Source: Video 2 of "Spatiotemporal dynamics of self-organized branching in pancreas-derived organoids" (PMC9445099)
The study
The authors embed single primary mouse pancreatic ductal adenocarcinoma (PDAC) cells in floating rat-tail collagen I gels, let them grow into multicellular organoids over about 13 days, and use live confocal imaging at different ages to follow how cells move, how organoid shape changes and how the surrounding matrix responds.

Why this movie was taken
It is part of the basic description of growth, showing an early organoid at day 4-5 of culture, with no drug treatment mentioned. The cells are probably from the Ptf1a-Cre; Kras-G12D mouse tumour used for most of the work; the movie legend does not give the genotype. Left panel: nuclei labelled with the live DNA dye SiRDNA (white). Right panel: bright field of the same field. Both are summed projections of confocal stacks. One image every 15 min, for 12 h; the printed clock is hh:mm:ss. Scale bar 100 µm.

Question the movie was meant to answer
How do the cells and the overall outline of a young organoid in collagen behave over these hours?

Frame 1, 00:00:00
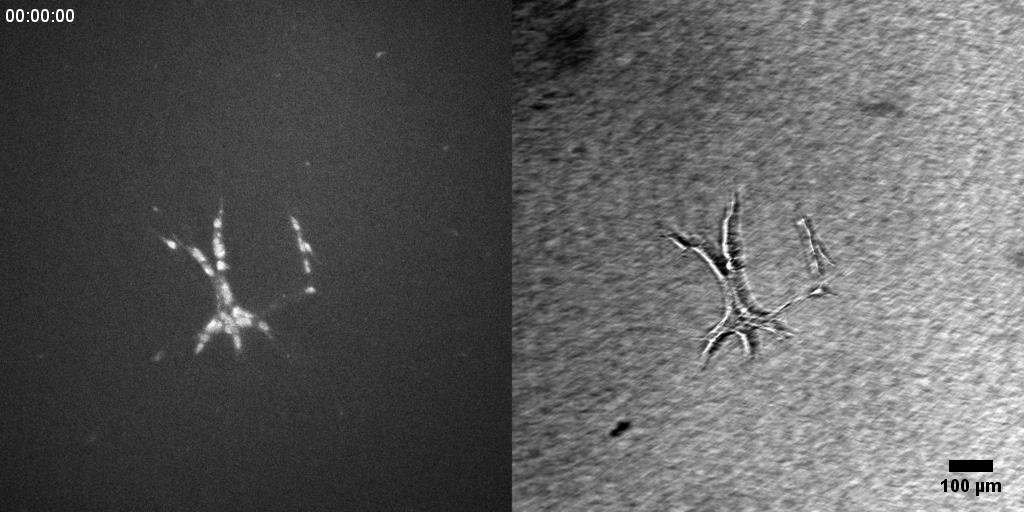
A single PDAC cell embedded in collagen I has, over four to five days, probably founded this small branched colony, in which roughly two dozen nuclei can be told apart by SiRDNA. Its cells are held together by cell–cell adhesions and grip the collagen fibres through integrins. In other carcinoma cultures in collagen, cells at the branch tips pull on fibres with actomyosin and cut a path with membrane-bound proteases, while followers divide and move along the track; whether that happens here is what the next 12 h can test.

At this age the organoid is an invading, star-shaped multicellular structure rather than a rounded cyst. Several arms radiate from a compact junction, and their nuclei line up in single or nearly single file, elongated along the arm, as expected for cells confined in narrow collagen channels. The arms taper to points in bright field, suggesting protrusive leader cells, and I see no lumen. Spaced nuclei in the upper arms suggest stretched, loosely packed cells. To one side, a short chain of about four cells stands apart, yet a thin process runs from the core to its nearest cell, so it may be a partly separated branch or a neighbouring colony making contact. A single frame cannot separate extension from retraction, or show whether cells move within arms.

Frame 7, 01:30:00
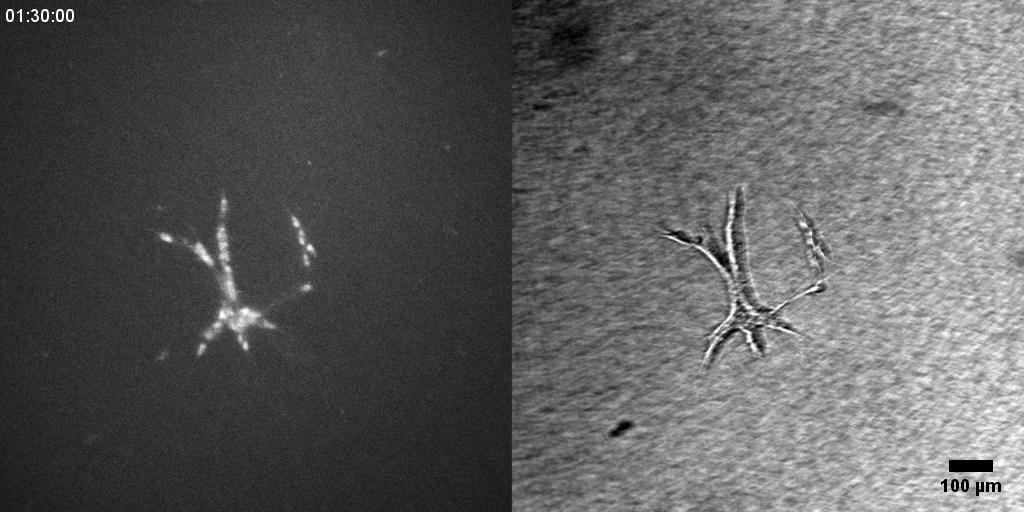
Cells are moving along the arms faster than the organoid's outline is changing, and one tip cell has probably just divided. In the middle lower arm the front nucleus becomes compact and bright at 00:45 as the cell rounds and draws the tip back; by 01:15 two SiRDNA bodies lie side by side, and by 01:30 they are about 20 µm apart along the arm, whose tip is regrowing. A second nucleus sliding up from the core could look similar, so both bodies must persist to confirm division.

In the long upper arm the leading nucleus advances about 40 µm toward the tip, mostly after the first 45 minutes, while the bright-field tip barely extends. The lead cell is therefore probably drawing its body forward into a protrusion it already had, using actomyosin contraction, although nuclear movement inside a stationary cell is possible. Its nearest followers lag, but farther back nuclei redistribute and fill the gaps in the file. This corrects my reading of this arm's spacing as stretched, loosely packed cells: at least some gaps were transient products of movement.

The front nucleus of the neighbouring upper arm shifts outward only slightly. The side chain stays linked by its thin process, and its nearest nucleus moves only slightly toward the core, too little to show fusion or separation.

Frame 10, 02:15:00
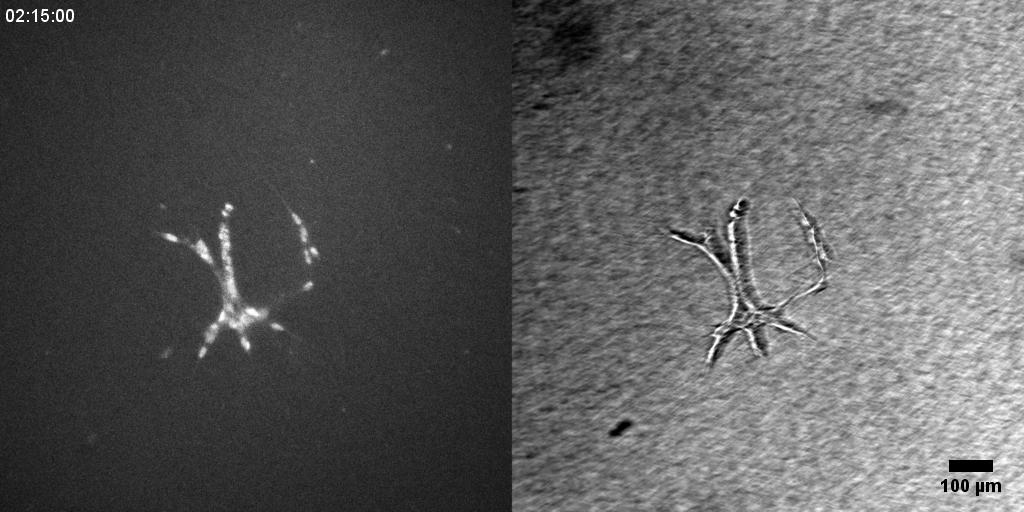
The lead cell of the long upper arm is most likely dividing at the very tip. It keeps an elongated nucleus until 01:45, then by 02:00 its chromatin is compact and bright and its body has rounded up in bright field. By 02:15 the SiRDNA signal has split into two bright bodies about 15–20 µm apart, roughly along the arm, as expected for anaphase or telophase. Apoptotic fragmentation could look similar, so both daughters must persist to confirm it.

The arm's pointed end pulls back about 25–30 µm as the cell rounds. Mitotic cells generally weaken their integrin attachment to matrix (PMC10104879) and stiffen their actomyosin cortex, so this tip has probably paused invasion to divide. My first note assigned division to followers; here, as probably in the middle lower arm, the cell at the tip divides. That arm's two bodies are still separate at 02:00 and its tip goes on lengthening, which supports division there, although the bodies overlap by 02:15.

Elsewhere, the short lower arm below the side chain's process lengthens modestly as its front nucleus moves away from the core, while the neighbouring upper arm draws back slightly. The side chain stays tethered.

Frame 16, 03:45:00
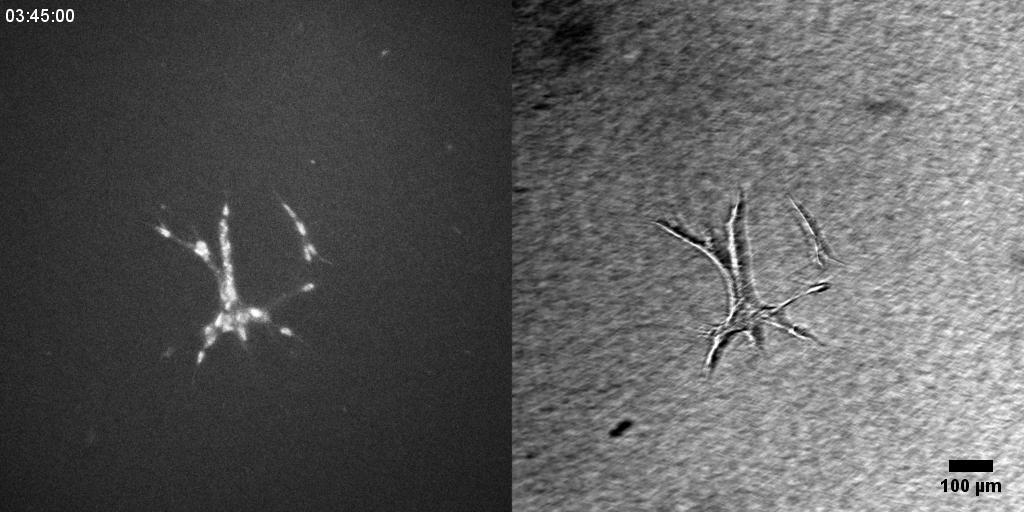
The colony has lost its bridge to the side chain. The link in bright field is continuous until about 03:00 and broken by 03:15, after which the gap widens. The cell I counted as the chain's nearest member stays joined to the core by a thin strand and now points outward as that arm's leader, while the chain's remaining cells turn a fine process away from it. This corrects my count: that cell behaves as part of the core. Opposed traction probably strained a weak cell–cell contact, although two colonies releasing a transient contact would look the same.

At the long arm's tip, the bright bodies separate without fragmenting further, and the pointed end regrows to roughly its pre-rounding length. That favours division over apoptosis, with a daughter probably re-adhering and resuming the lead.

Branches remain independent: the neighbouring upper arm shortens slightly, then extends 30–35 µm beyond its starting point, mostly after 03:15, ahead of its nucleus. The middle lower arm draws its nucleus back toward the core, while the adjacent arm's front nucleus advances.

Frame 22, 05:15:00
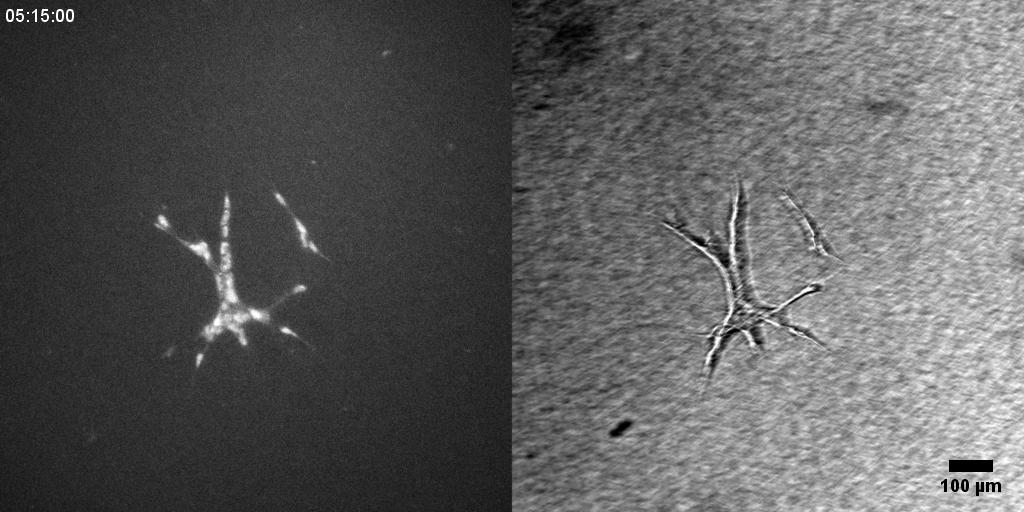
The organoid keeps remodelling arm by arm, with no net change in its star shape. In the straight, densely filled upper arm, the front nucleus advances steadily by about 20 µm, and the bright-field tip extends by a similar amount. The nuclei behind it spread into a more evenly spaced single file. The whole cell train is therefore probably advancing or stretching, unlike the earlier nuclear advance behind a nearly static tip.

The slanting upper arm behaves differently. Its tip withdraws by roughly 20 µm while its lead nucleus bends, looks forked by 05:00 and then shifts sideways. The lead cell is probably testing a new route through the collagen, but two overlapping nuclei would look similar.

The arm that lost its bridge retracts slowly, its lead nucleus moving about 15–20 µm coreward, which suggests gradual contraction more than sudden elastic recoil. The freed chain straightens, and its far nucleus moves outward by about 20 µm, so it remains motile without the organoid. I see no convincing new division.

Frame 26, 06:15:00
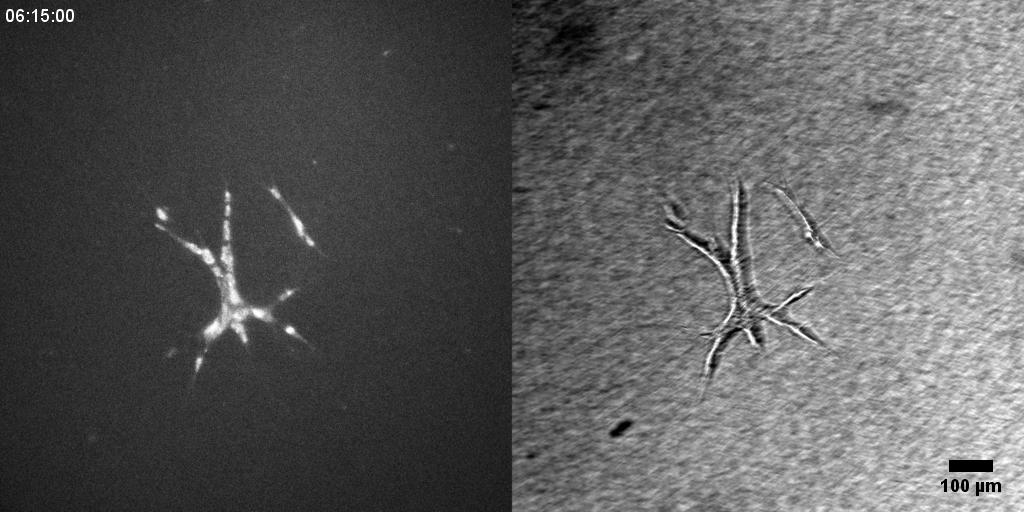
The slanting upper arm is probably starting to fork, with its front cells taking different routes through the collagen. One bright nucleus moves about 15 µm sideways while a smaller, dimmer body stays on the arm's original line, and bright field gains a second projection at the tip. My "forked nucleus" was therefore more likely two overlapping nuclei than one bending nucleus, although a nuclear fragment is not excluded. Behind them, the clumped followers spread into a file.

The freed chain now migrates as a unit: its front, middle and rear nuclei all shift roughly 12–20 µm the same way, along its axis and away from the gap. Since the organoid's core stays put, this is not drift, and these cells are probably still mechanically coupled.

The arm that lost its bridge pulls its lead nucleus another 25–30 µm coreward, its blunt end thinning to a taper, as expected if the cell body is withdrawing along a remaining process. The straight arm's front nucleus advances about 10–15 µm behind a nearly static tip.

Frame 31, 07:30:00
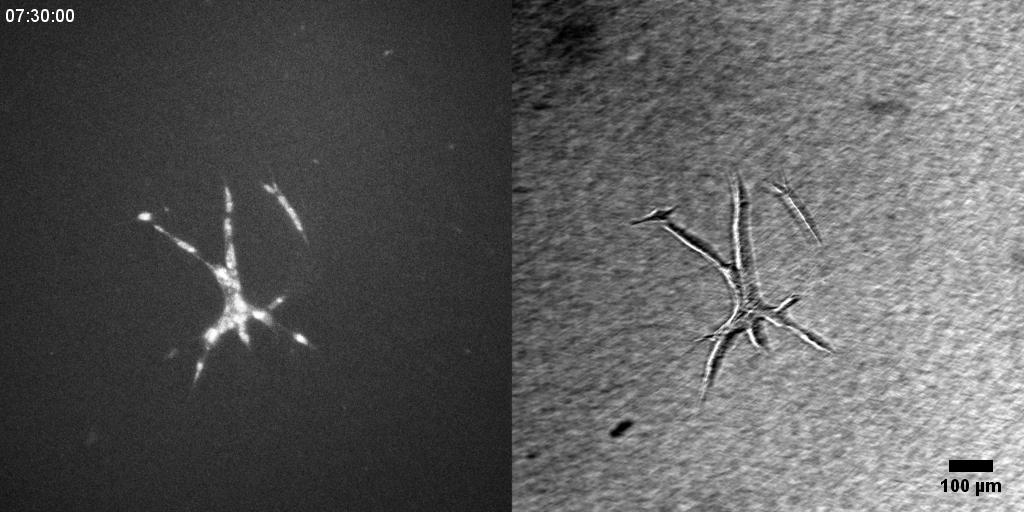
The lead cell of the slanting upper arm is choosing one route: its nucleus moves about 40 µm sideways by 07:15, then stalls while a pointed process reaches on for roughly another 20 µm, as in protrude-then-pull migration. The second bright-field projection disappears, but the smaller SiRDNA body does not follow the leader: it stays on the arm's original line, where it becomes the front of the follower file. What I called a fork was therefore more likely a leader turning away from the body behind it than two lasting branches. The followers thin into a sparse file, probably because the front outpaces cells still crowded at the arm's base.

The freed chain draws in its rear process and its rear nuclear signal moves about 45 µm forward, but its front gains only about 15 µm and splits into two prongs. It is therefore shortening, by roughly a fifth, perhaps as its leader meets competing paths in the collagen.

The arm that lost its bridge withdraws its nucleus another 25–30 µm, whereas the arm below it advances nucleus and tip by some 20–25 µm. Traction and adhesion thus seem to be set locally, arm by arm. I see no convincing division.

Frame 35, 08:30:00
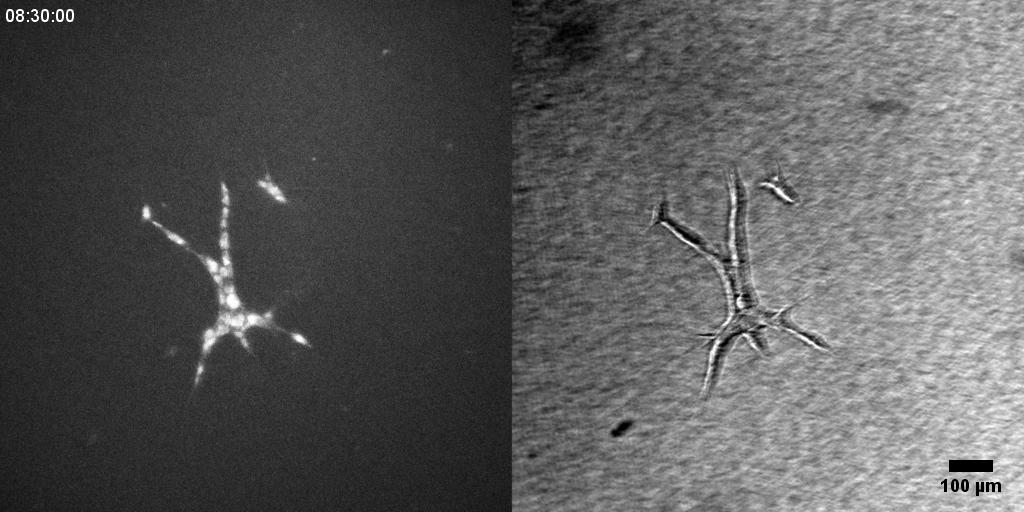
The freed chain is pulling in its rear while its front barely moves. Its trailing end travels about 95–100 µm forward over the hour, fastest in the last half, but its front shifts only about 10–15 µm, so its nuclei bunch up and its length roughly halves. Rear de-adhesion plus actomyosin contraction probably drives this, with the two persistent front prongs serving as anchors while the cells settle on a route.

The slanting arm's leader has not committed to its sideways route, contrary to my last note: it loses its long process, its nucleus backs up about 20 µm after 08:00 and turns, and a new projection points along a different direction.

The arm that lost its bridge draws its nucleus another 40 µm or so to the base of the neighbouring arm, leaving thin processes behind. The straight arm creeps forward about 10–15 µm. In the core, one nucleus becomes round and bright from 08:00; it may be entering mitosis, but it has not split, and nuclear overlap or a dying cell remain possible.

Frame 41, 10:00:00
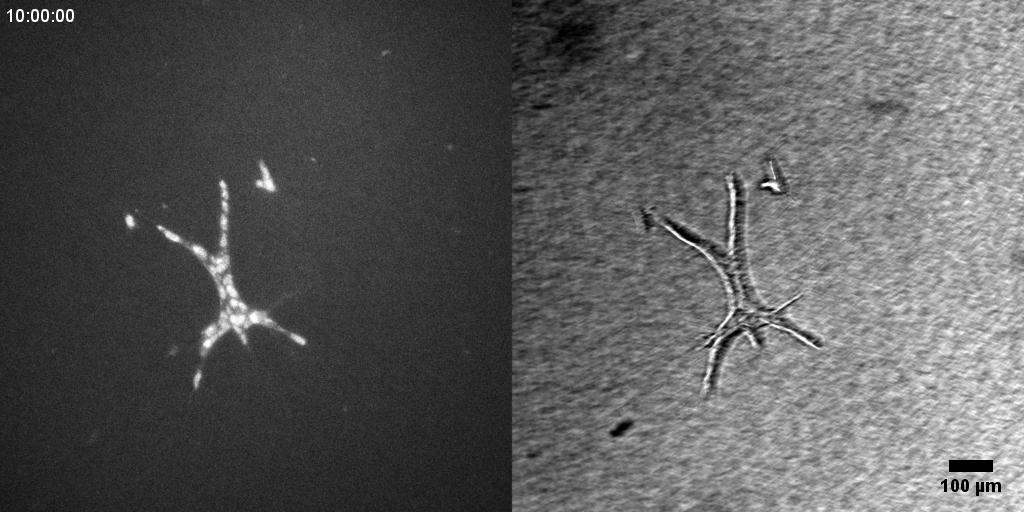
A cell where the upper arms join the core divides. Its nucleus, round and bright until 08:30 while its body was rounded in bright field, gives two compact SiRDNA bodies at 08:45. They move about 25–30 µm apart by 09:00, along the axis of the trunk, and both persist to 10:00 without fragmenting, which favours mitosis over apoptosis. So cells well behind the tips also add to the organoid.

The slanting arm's leader is outrunning its followers and may be detaching. Its nucleus advances about 40 µm, mostly by 09:30, while the next nucleus hardly follows, so the nucleus-free gap roughly doubles. In bright field the small, compact leader still lies within about a cell's length of the arm's pointed end. A thin contact may remain, so this is not yet a proven single-cell escape. Probably its traction exceeds what the leader–follower junction transmits.

The freed chain begins to resolve its two prongs: nuclear signal moves into the one pointing away from the core, while the rear closes up another 30 µm or so and a side stub persists.

The lower arm's front nucleus moves about 20–25 µm into an almost static tip. The arm that lost its bridge draws its nucleus into the core, yet its remaining process lengthens, so protrusion and nuclear position are uncoupled there.

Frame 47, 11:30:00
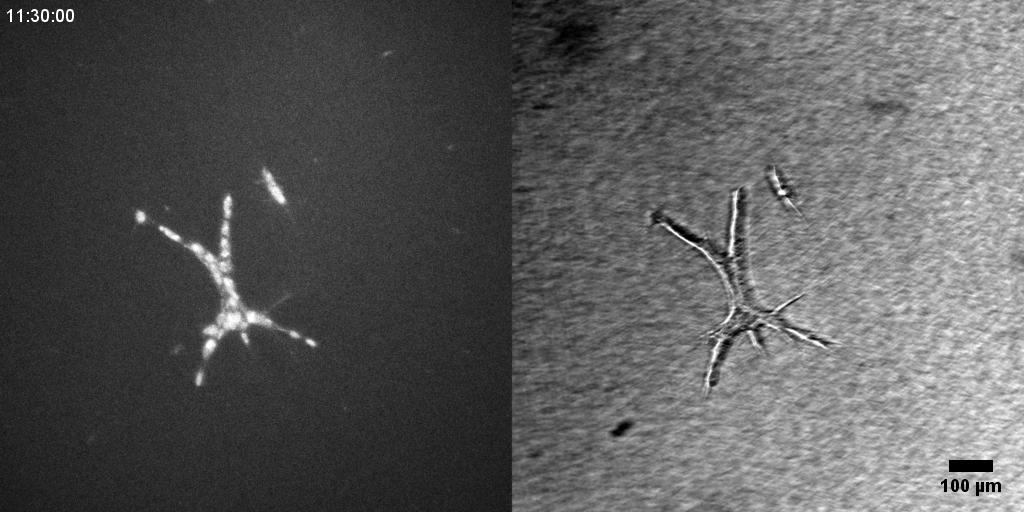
The lead cell of the lower arm nearest the lost bridge is most likely dividing, then resuming invasion. Its elongated nucleus is compact and its body rounded by 10:15; two SiRDNA bodies are resolvable by 10:45 and about 40 µm apart by 11:30, without further fragmentation. The pointed tip then extends roughly 40 µm beyond its starting length. This third probable tip division supports a brief pause rather than lasting loss of leadership, with one daughter apparently at the front.

The slanting arm's leader sends out a fine process around 10:45, withdraws it and moves about 20–25 µm back toward its stationary followers. That argues against the detachment I suggested. The straight arm also retracts about 30 µm, mostly after 11:00, and its nuclei crowd together, perhaps through contraction or weakened tip adhesion.

The freed chain largely absorbs its side stub and straightens, but its former rear pushes out a long process and nuclei follow by about 35 µm. It has therefore probably reversed polarity, perhaps back along its own collagen track.

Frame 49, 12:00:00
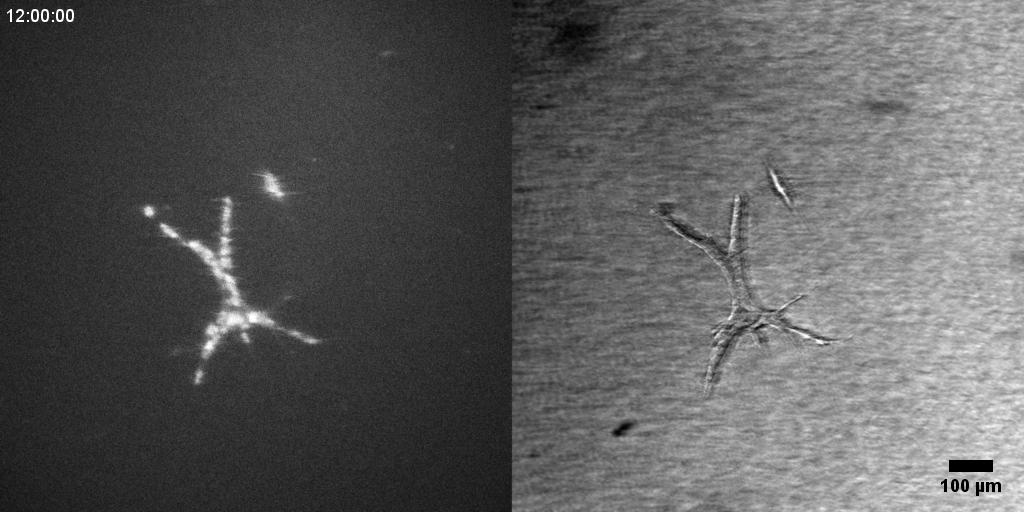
The slanting arm's leader keeps drawing back toward its followers, moving another 20 µm or so while the follower file stays put, so its nucleus-free gap narrows. That further weakens detachment and suggests a leader still searching for a path, possibly on a remaining contact.

In the arm nearest the lost bridge, both SiRDNA bodies persist and hold their positions, the front one is elongated again, and a fine process reaches about 20 µm farther from the tip. This supports division over apoptosis, with a daughter at the lead and probing ahead.

The freed chain's reversal stalls: by 11:45 its nuclear signal has shortened by roughly a quarter, drawing in at both ends, and by 12:00 its core-facing process is shorter. My polarity-reversal reading was therefore premature. Parallel spikes around nuclei throughout the organoid are probably scan jitter, not filopodia.

Over 12 h, cells repeatedly advanced, retreated and probably divided at tips and near the core, while the organoid stayed star-shaped. Net invasion was uneven: the arm nearest the lost bridge gained roughly 100 µm and the opposite lower arm 60–70 µm, whereas the straight arm's tip ended about where it began.

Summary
PDAC cells in this young organoid probably invade as chains. Leaders presumably grip collagen through integrins and pull with actomyosin, while followers crowd or spread behind them; no adhesion, force or fibre signal is shown. From 00:00 a star of tapered arms surrounds a compact core. Four cells probably divide: at the middle lower arm's tip (00:45–01:15), the straight upper arm's tip (02:00–02:15), where the upper arms meet the core (rounded from 08:00, split by 08:45), and at the tip of the lower arm nearest the lost bridge (10:15–10:45). The link to a side chain breaks at 03:00–03:15. The cell at the broken end returns to the core by 10:00, leaving a thin process, while the freed chain moves away, contracts most between 07:30 and 08:30, and partly turns back. The slanting arm's leader explores, outruns its followers by 10:00, then retreats. The straight arm advances after its tip division until about 10:00, then withdraws. From first to last frame, the arm nearest the lost bridge gains roughly 100 µm and the opposite lower arm 60–70 µm.

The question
The movie answers it partly. Cells move back and forth along arms over tens of micrometres, and each arm extends or retracts independently. The outline keeps its plan: 00:00, 06:15 and 12:00 all show a branched star with a stable core. Within it, two lower arms lengthen, the bridge arm loses its leading cell to the core, the slanting arm's leader ends about 90 µm from its start, and the straight arm's tip ends near where it began despite reaching further at 10:00. Frames at 00:00 and 03:45 show the loss of the bridge. In mammary organoids, back-and-forth cell motion in branches generates tension that remodels collagen (PMC8115695); here the motion is visible, the remodelling is not. Summed projections hide vertical movement, nuclei give no cell borders, and one organoid cannot establish typical behaviour or how growth continues.

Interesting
First, three tip cells probably divided and their arms re-extended, though the middle one later drew back; a fourth cell divided near the core. Proliferation and leadership may be compatible, with daughters inheriting the collagen track, and division is not confined to tips. I am fairly confident of the divisions, least of the middle-arm one, and less so of the inheritance. H2B and membrane reporters imaged every 2–3 minutes would test both.

Second, the freed chain shifted about 150 µm by 10:00 while the core stayed put, and it shortened before partly turning back. Small clusters may be less anchored than organoid arms. The movement is clear, the cause a guess. Laser-cutting links in many colonies, with collagen reflection imaging and traction measurement, would test it.

Third, the bridge arm's nucleus entered the core while its process persisted, and elsewhere nuclei advanced behind static tips. Protrusion and nuclear transport may be separately controlled. I am moderately confident, since a follower could own the process. Mosaic membrane labelling, with acute myosin II or Arp2/3 inhibition, would separate these explanations.

